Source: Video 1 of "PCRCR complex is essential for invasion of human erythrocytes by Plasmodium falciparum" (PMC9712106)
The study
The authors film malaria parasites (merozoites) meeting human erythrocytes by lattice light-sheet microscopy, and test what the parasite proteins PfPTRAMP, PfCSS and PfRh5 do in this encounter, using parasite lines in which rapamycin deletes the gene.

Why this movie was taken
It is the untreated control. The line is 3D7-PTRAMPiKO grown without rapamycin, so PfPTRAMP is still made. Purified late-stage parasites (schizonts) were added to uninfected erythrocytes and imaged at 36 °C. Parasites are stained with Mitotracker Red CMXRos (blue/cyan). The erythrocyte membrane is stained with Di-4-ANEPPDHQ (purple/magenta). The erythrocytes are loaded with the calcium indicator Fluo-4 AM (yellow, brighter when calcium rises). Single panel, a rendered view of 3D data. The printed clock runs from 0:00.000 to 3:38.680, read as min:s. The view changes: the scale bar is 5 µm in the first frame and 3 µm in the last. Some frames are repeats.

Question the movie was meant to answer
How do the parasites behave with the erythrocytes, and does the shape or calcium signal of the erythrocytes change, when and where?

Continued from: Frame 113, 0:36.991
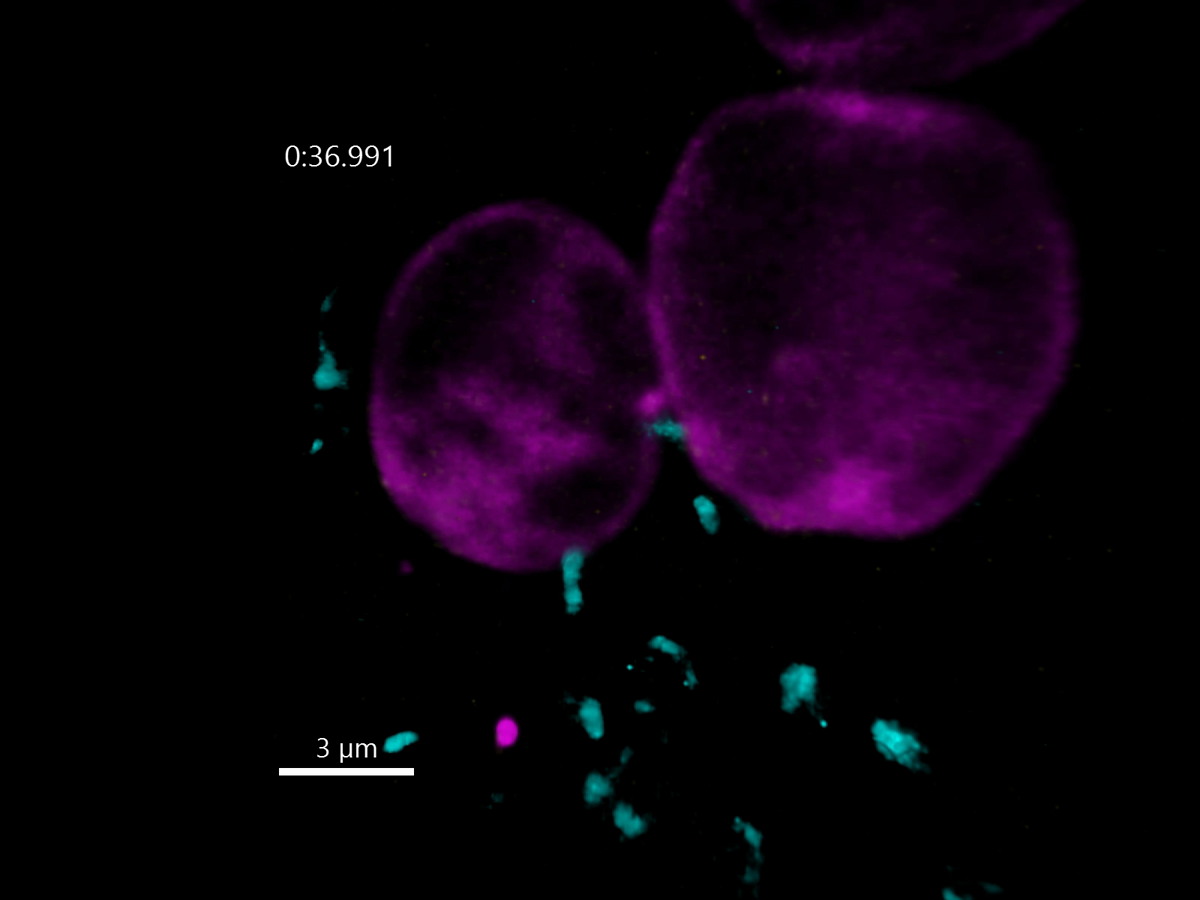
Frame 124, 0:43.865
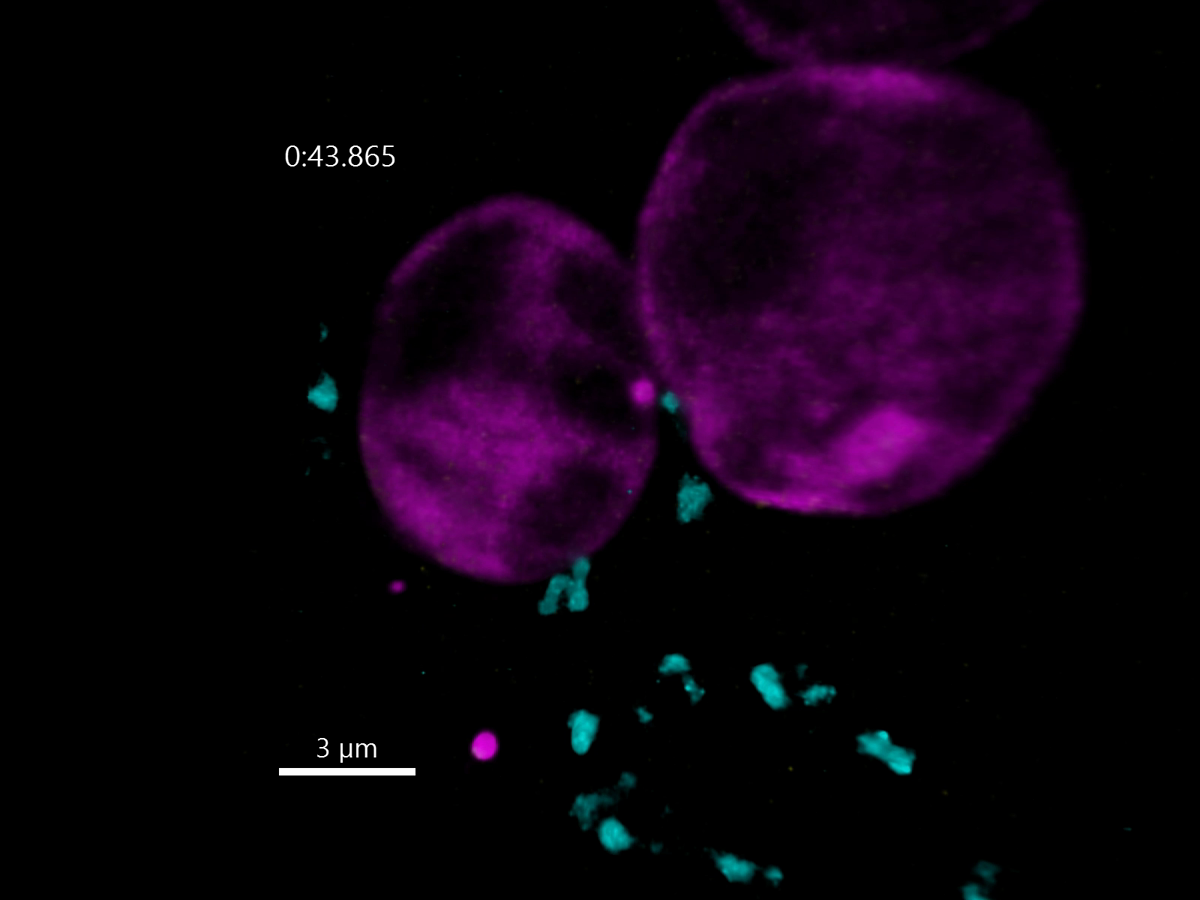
A merozoite in the cleft may be starting to enter the larger erythrocyte. Spanning the gap at 37–40 s, it has one end against this host, where it dims into the rim beside a fresh membrane patch. By 42.6 s its visible Mitotracker area has halved and what remains is close to the larger cell's surface. Progressive loss from the host side is what entry would produce, though a body tilting or moving in depth would also shrink. The bright membrane bead on the smaller cell's rim beside it may be a pinched fold or an adhering vesicle.

Other contacts remain a mix of brief touches and longer attachments. A second merozoite, lower in the cleft, touches the larger cell near 40 s, then stands clear by 42.6 s. At the smaller cell's lower rim, the rod opens into a fork, supporting two merozoites, at least one still in contact. The larger cell's flattened edge is rounder by 40 s and its membrane patch elongates inside the outline, so the earlier bending was reversible, as elastic recoil of the membrane skeleton would allow.

Fluo-4 shows no clear punctum or cell-wide rise, and neither erythrocyte crenates.

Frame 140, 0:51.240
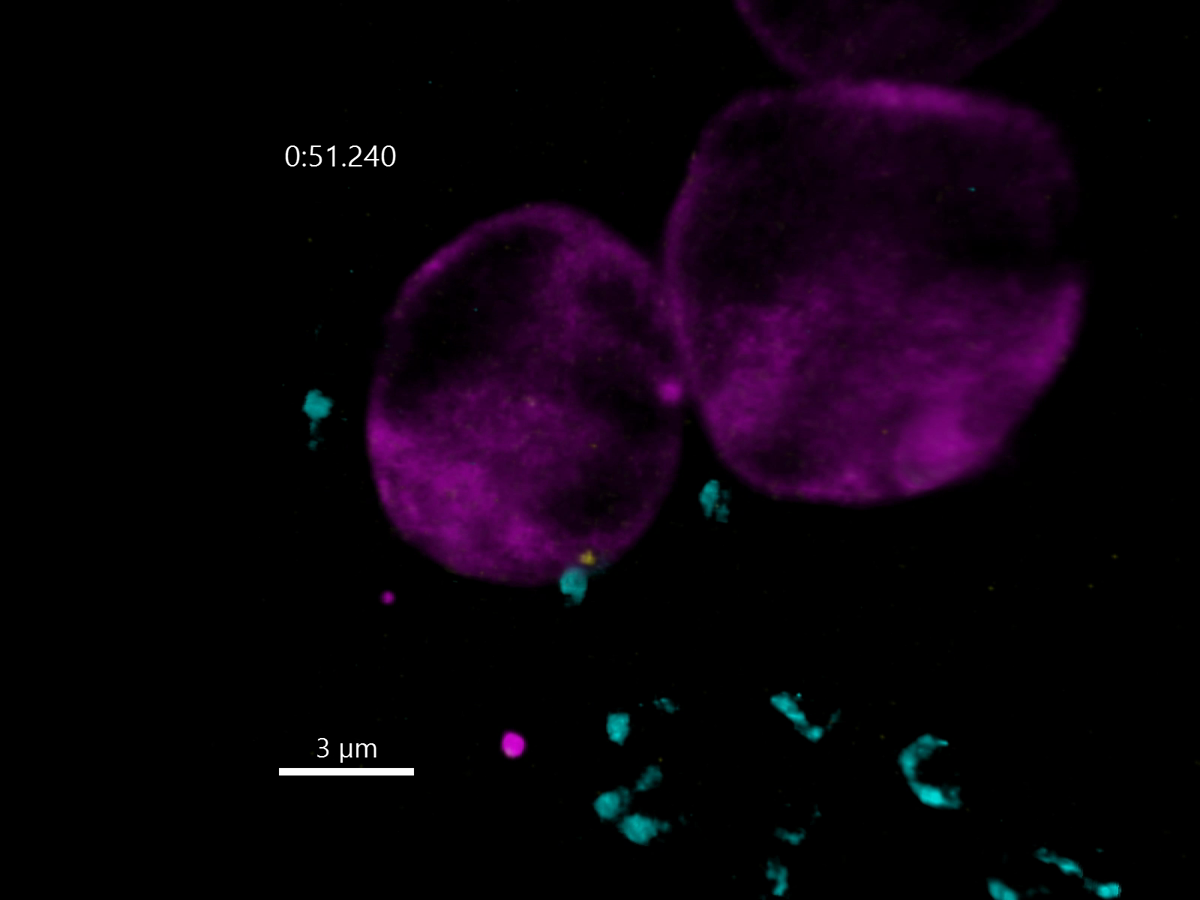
A merozoite on the smaller erythrocyte's lower rim now triggers the clearest calcium signal so far. A compact, bright Fluo-4 punctum appears at its host-facing tip in the volume arriving near 48.6 s, then halves in brightness by 51.2 s and lies just inside the rim. The rest of the host stays dark, so calcium is raised only locally. This repeats the 17 s signal more strongly, with a different parasite, and fits apical contact with PfRh5–basigin engagement, as known from other work. Calcium entering the host or material released from the parasite's apex could both produce it. The forked pair is now a single compact body at the rim, so one merozoite has probably left or is hidden behind the other. The Mitotracker body still lies largely outside the rim, so entry has not been shown.

The cleft merozoite on the larger erythrocyte dwindles to a dim spot on that cell's rim near 45.7 s and is gone by 48.6 s, while a broad membrane patch stands just inside. It has probably entered or been wrapped there, though drifting out of view is not excluded. This cell's other membrane patch brightens and spreads, then fades, and its outline is angular again by 51.2 s. Neither cell crenates.

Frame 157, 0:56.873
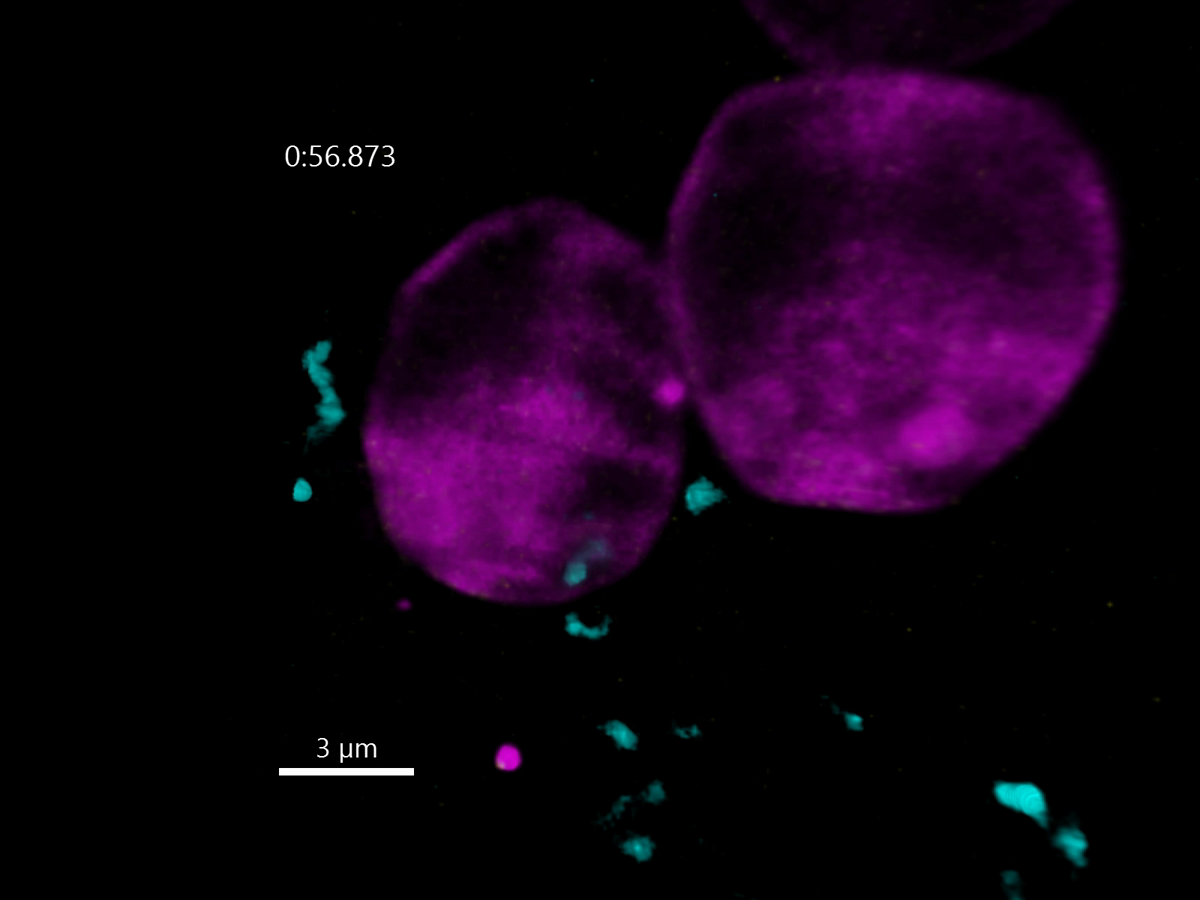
The merozoite that triggered the calcium punctum may now be starting to enter the smaller erythrocyte. By the volume arriving near 54.2 s the bright Fluo-4 point is gone, and the Mitotracker body dims where host membrane overlaps it. By 56.9 s the body is stretched to about 1 µm and lies wholly within the outline, partly because the rim has moved outward past it. Loss of the punctum followed by inward movement within seconds is the order known from other work for calcium, junction formation and entry. However, a parasite sliding beneath the cell would look similar, and no ring-like junction is visible. A second, crescent-shaped merozoite now sits just outside this rim, possibly the hidden member of the forked pair.

The larger erythrocyte rounds out again, its angular edge bulging by almost 1 µm with no parasite visible there, so recoil or cell movement is likelier than direct pushing. Neither cell crenates or shows a cell-wide calcium rise.

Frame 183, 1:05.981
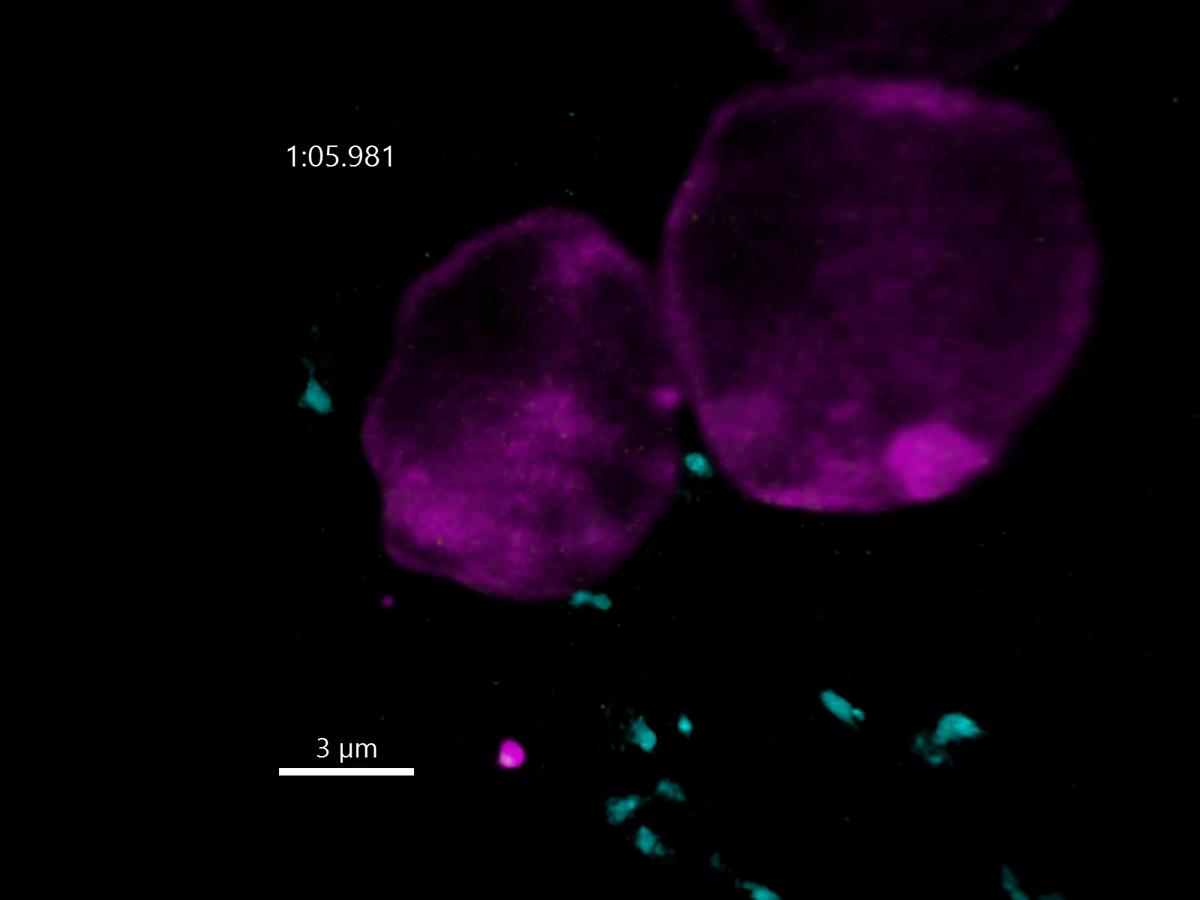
The smaller erythrocyte is starting to buckle, possibly the first step of echinocytosis. Its smooth outline becomes angular near 62.5 s, and by 66 s shallow dents and blunt corners run along the flank away from the cleft, where no merozoite touches it. A change beyond the contact sites suggests a response of the whole membrane and its skeleton rather than local pulling, though there are no spikes yet. In other work crenation begins on average 31–38 s after internalisation ends (PMC4344246). Buckling comes about 35 s after the first merozoite came to lie inside this outline, but only 14 s after the second punctum, so the first parasite is the likelier trigger.

The second merozoite rounds up from its stretched form, dims with each volume, and is undetectable by 66 s. That fits masking by host membrane after entry, but a parasite drifting out of view would also vanish. The neighbouring merozoite now lies flat against the rim, without a punctum.

The larger erythrocyte keeps a bright membrane patch that grows more compact and angular without detectable Mitotracker inside, so it is probably a persistent fold. Fluo-4 stays low in both cells, so the buckling begins without a clear cell-wide calcium rise.

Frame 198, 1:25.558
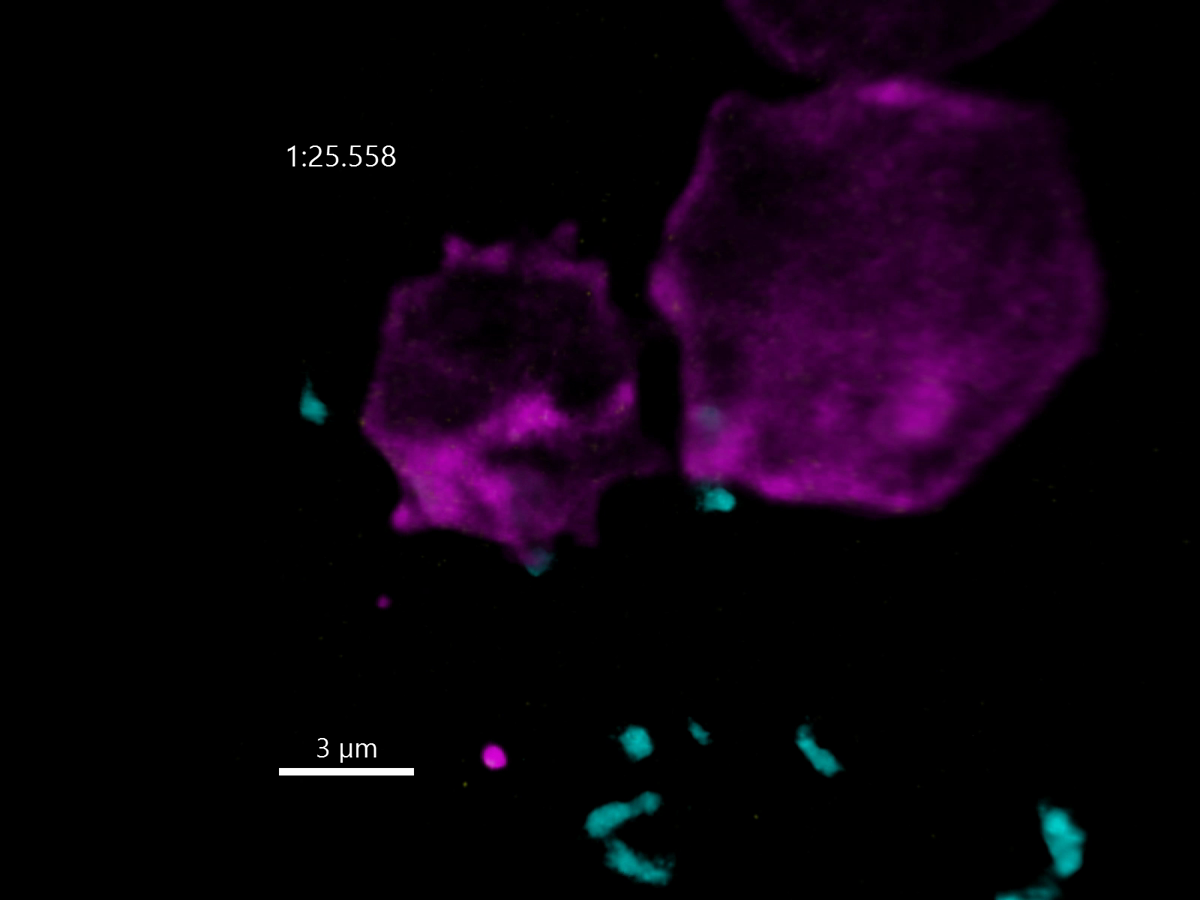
The smaller erythrocyte is now an echinocyte: its early buckling has become crenation of the whole cell. Blunt corners sharpen from about 69 s, small spikes line the rim by 79–82 s, and by 85.6 s the body has contracted by about 1 µm and pulled away from its neighbour. Other work links crenation to parasite-induced membrane remodelling or rhoptry lipid release and found no role for the potassium channel that calcium opens (PMC8206130). Fluo-4 fits that: it stays low, without a clear cell-wide rise.

A dim Mitotracker body reappears inside the lower rim from 69 s, clearest near 75 s, and by 78 s lies within a rounded membrane patch. It is probably the second merozoite, now wrapped in host membrane. Another faint body appears farther along the flank near 78 s, close to where the first merozoite faded, so this host may contain two. The neighbouring merozoite remains outside.

The larger erythrocyte turns polygonal by 83 s with small bumps facing the cleft by 85.6 s. From 69 s a dim Mitotracker body shows inside its cleft-side membrane patch, near where the cleft merozoite dwindled about 35–40 s before this shape change. Entry followed by early crenation is the best reading, though surface overlap remains an alternative.

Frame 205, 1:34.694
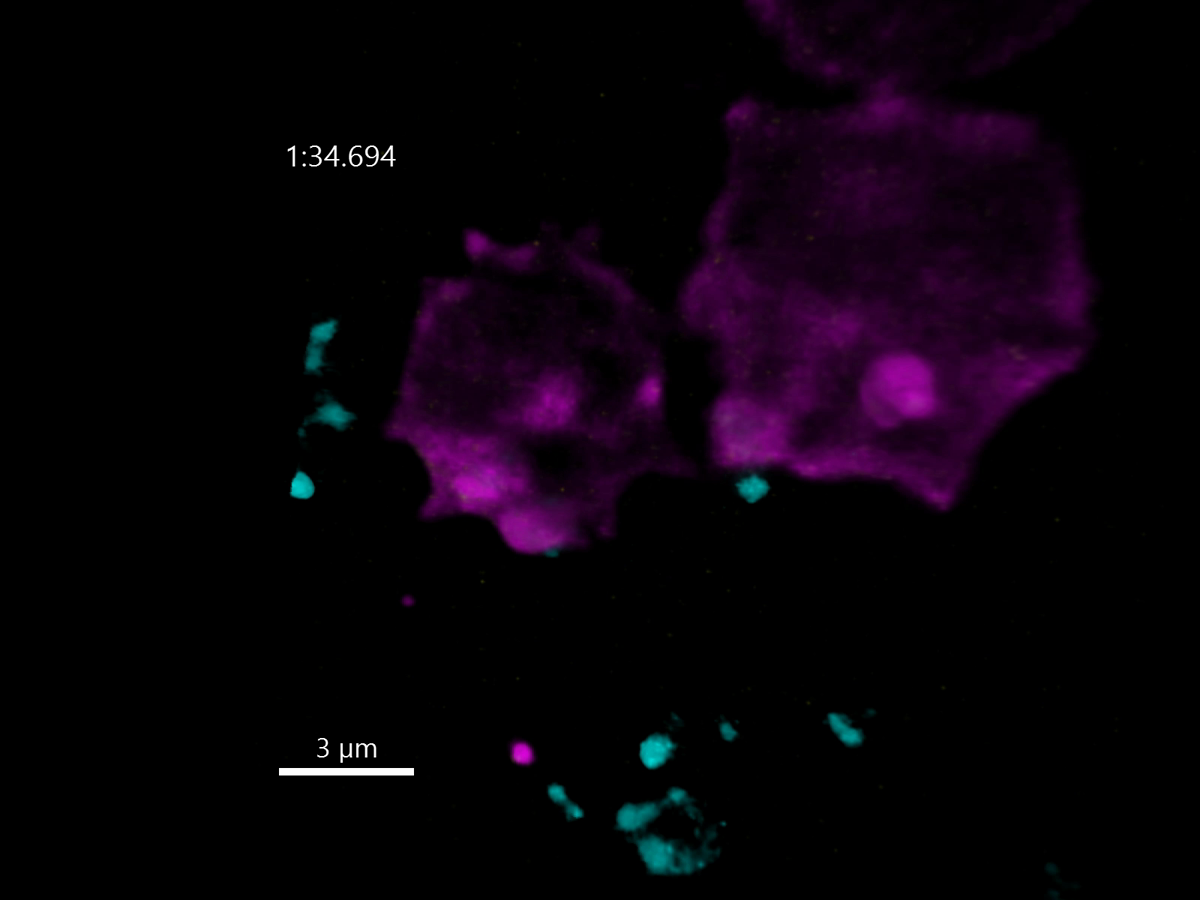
The larger erythrocyte is now crenating too, roughly 25–30 s after its neighbour began to buckle and about 45 s after a merozoite dwindled at its cleft face. Its polygonal outline draws in between the corners: one far corner projects by 1:32, and by 1:34.7 the edges beside it are concave and the cell is nearly 1 µm narrower. Retraction far from the attached parasites again suggests a whole-cell membrane–skeleton response. The membrane patch has become a round knob without detectable Mitotracker; a mobile dimple or fold, or a spicule seen end-on, could look like this.

At this cell's cleft corner, the dim Mitotracker body persists and blends into a rounded membrane patch, strengthening the case for entry. A merozoite just outside vanishes near 1:32 and returns, showing how poorly disappearance alone indicates invasion.

The smaller cell stays crenated, with faint Mitotracker bodies still at its flank and lower end. A membrane bulge now forms around the lower one, as expected of a wrapped parasite, while little of the neighbouring merozoite shows outside it. Fluo-4 shows no host punctum or cell-wide rise.

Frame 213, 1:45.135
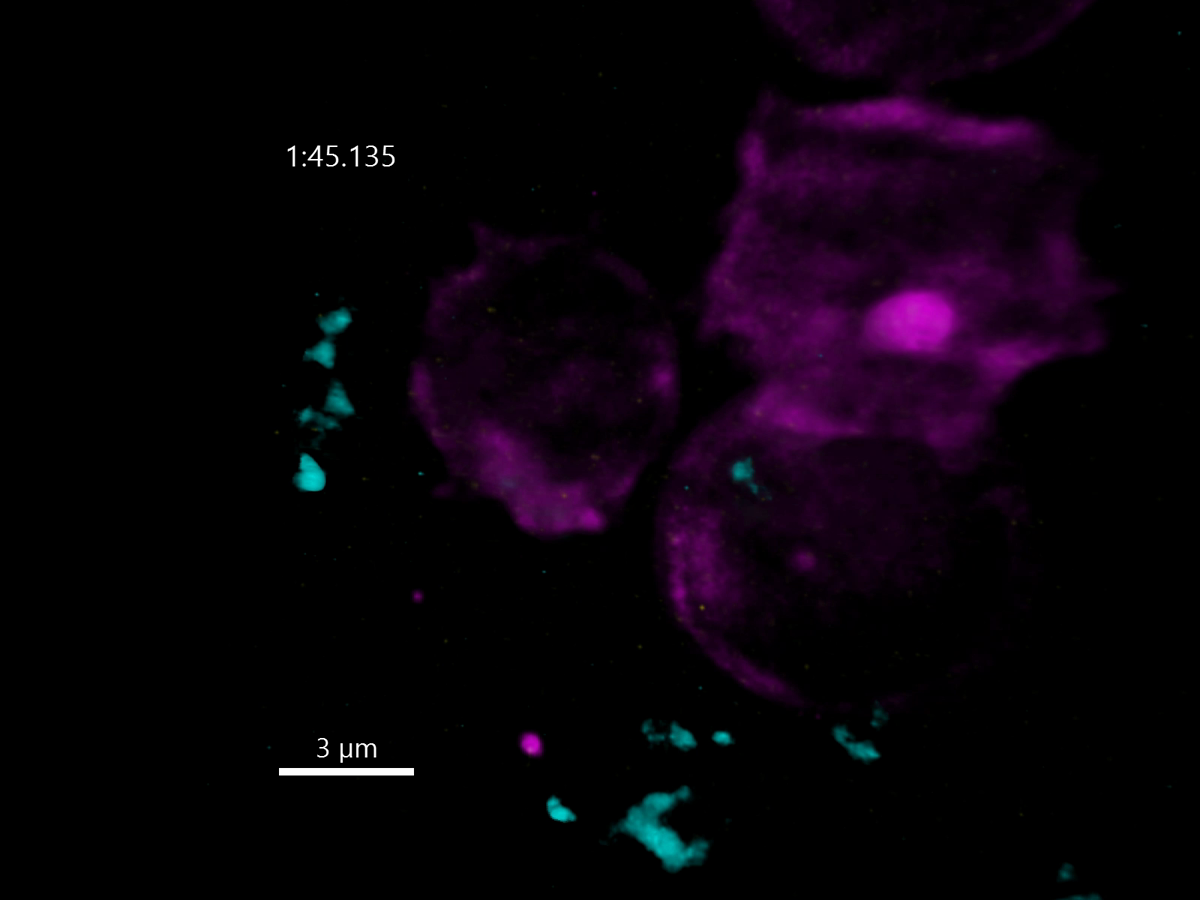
Parasite bodies wrapped in host membrane are now clearest in both crenated erythrocytes. Near 1:37–1:40 the smaller cell shows two Mitotracker bodies, one filling the lower bulge and one farther along the flank, each within its own rounded membrane patch. The larger cell holds one in its cleft-corner patch, distinct from the merozoite just outside. Separate compartments fit three parasites in vacuoles, two in the smaller host and one in the larger, although projection cannot exclude parasites tucked beneath the cells. All dim by 1:45.

A third erythrocyte sweeps past meanwhile. Its faint outline appears beside the larger cell by 1:38.6, crosses the cleft and lies below by 1:45, about 8 µm wide. It is smooth and round, so crenation is not affecting every cell here, though its parasite contacts are unknown. Such a fast crossing suggests drift or flow.

The larger cell's far edge grows sharper projections. The smaller cell looks rounder with fewer spikes in the last volume only, which rotation or a nudge from the passing cell could explain. The Mitotracker body now inside the passing cell's outline probably just overlaps it. Fluo-4 stays low in all three.

